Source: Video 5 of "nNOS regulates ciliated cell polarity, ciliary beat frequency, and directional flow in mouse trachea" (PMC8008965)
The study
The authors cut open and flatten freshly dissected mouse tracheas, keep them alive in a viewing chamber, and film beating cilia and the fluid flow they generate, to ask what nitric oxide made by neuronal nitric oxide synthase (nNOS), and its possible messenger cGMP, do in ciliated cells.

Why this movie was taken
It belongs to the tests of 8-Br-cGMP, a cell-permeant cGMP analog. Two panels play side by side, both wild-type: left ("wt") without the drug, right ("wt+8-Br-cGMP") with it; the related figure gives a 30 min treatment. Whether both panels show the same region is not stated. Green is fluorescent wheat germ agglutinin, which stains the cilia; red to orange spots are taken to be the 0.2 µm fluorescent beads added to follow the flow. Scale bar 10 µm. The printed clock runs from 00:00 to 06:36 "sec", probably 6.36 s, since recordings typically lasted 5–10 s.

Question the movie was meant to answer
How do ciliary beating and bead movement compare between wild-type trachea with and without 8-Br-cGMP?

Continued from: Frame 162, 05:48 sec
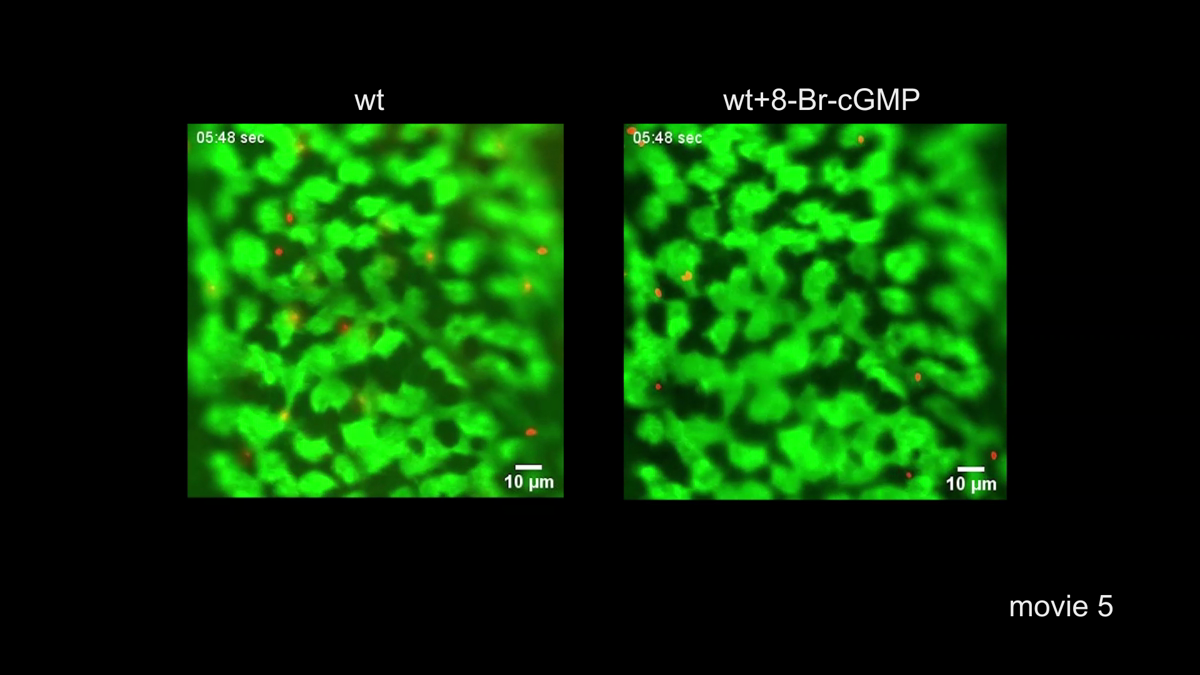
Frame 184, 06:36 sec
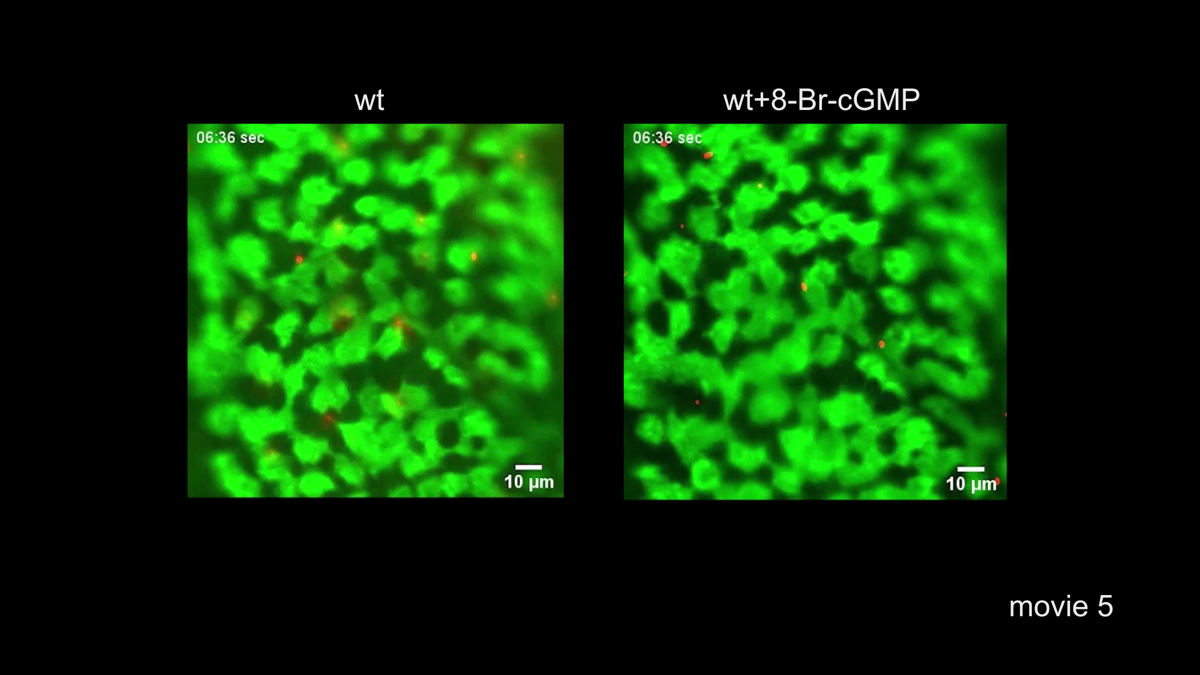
The cilia are still driving both currents toward the blurred edge. In the last 0.09 s, assuming hundredths, most treated beads gain about 4.5–10 µm (roughly 50–115 µm/s) and untreated beads about 1–3 µm (roughly 10–35 µm/s). Tufts stay in place, so 8-Br-cGMP would be changing how existing cilia beat; protein kinase G is one candidate, but nothing here reports it.

The treated flow is pulsed. Three beads well apart jump about 4–6 µm, pause or slip slightly back, then advance about 3–4 µm again, pulses some three to four frames apart. That matches the treated cilia, which cycle about once in four frames (roughly 11.5 Hz), so each stroke probably pushes beads near the tips. One untreated bead advances about 3 µm, then swings back nearly 2 µm.

The treated bead that barely moved over the sparse gap is now about 16 µm farther on, so it was slow, not stuck. To the end the typical treated patch beats faster than the typical untreated one and few treated patches are slow, which together with the bead steps favours faster beating and faster transport under 8-Br-cGMP. Bead height remains uncontrolled.

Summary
Multiciliated cells of the wild-type mouse trachea beat and carry fluid across the epithelium. The tuft map is the same in both panels, so they almost certainly show one field without and with 8-Br-cGMP. Tufts keep their places throughout while their outlines flicker with the beat. Beads rock with the strokes and also ride a net current toward the same blurred edge in both, so the drug did not visibly change flow direction or tuft arrangement. With the drug, cilia typically beat faster and more uniformly, and beads travel about twice as far per unit time.

The clock rolls over at 60 and advances about 2.17 units per frame. The movie lasts about 4 s if units are hundredths, or 6.6 s if sixtieths. Rates here assume hundredths, which fits other submerged mouse tracheas (8.9 Hz and 39 µm/s at rest; PMC2654158), and fall by 40% for sixtieths. Comparisons hold if both panels share a frame rate, as their matching clocks suggest.

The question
The movie answers it for this field. Untreated patches of tuft beat at about 9.5 Hz (middle half about 5.5–12 Hz), treated ones at about 11.5 Hz (middle half about 10.5–13 Hz). About two thirds of matched patches are faster with the drug and a fifth slower. Roughly a quarter of untreated patches beat below 5.5 Hz, but only 2% of treated ones. The difference is steady from start to finish.

Beads followed for at least 12 frames move at about 30 µm/s (middle half 22–40) without the drug and 63 µm/s (51–74) with it. Compared place by place, treated beads are faster in 26 of 29 spots. The first few frames (00:00–00:08) are too short to show this. With one recording per condition and no vehicle or time control, attributing it to the drug is likely but unproven. Nothing here reports protein kinase G, which is one of several cGMP targets (PMC4588039).

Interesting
1. Slow cells seem to join a common rhythm. One untreated cell sweeps once in about eleven frames, passing smoothly through every phase, while the same cell with 8-Br-cGMP cycles about every four frames. Typical frequency differs by only about a fifth, yet flow doubles, so the loss of slow cells, larger strokes or better coordination may matter more than frequency alone. I am fairly confident of the slow cells, less of their share in the flow. Filming the same cells above 200 frames per second before and after drug or vehicle, with stroke and phase mapped, would test this.

2. Beads advance in pulses at the beat frequency of their own tissue, about one per five frames untreated and one per four treated. Fluid near the tips therefore probably follows individual strokes. Confidence is moderate to high, since some thirty beads in each tissue agree with the cilia; faster imaging of beads and cilia at known heights would test it.

3. Untreated bead images are broader (about 4 µm against 2.5 µm), so those beads probably lie farther from focus, and the broadest move slowest. This does not seem to explain the gap: among spots of similar width (2.5–3.5 µm) treated beads still move about twice as fast. Similar blur does not prove equal height. Depth-resolved tracking with mucus labelling would settle it.

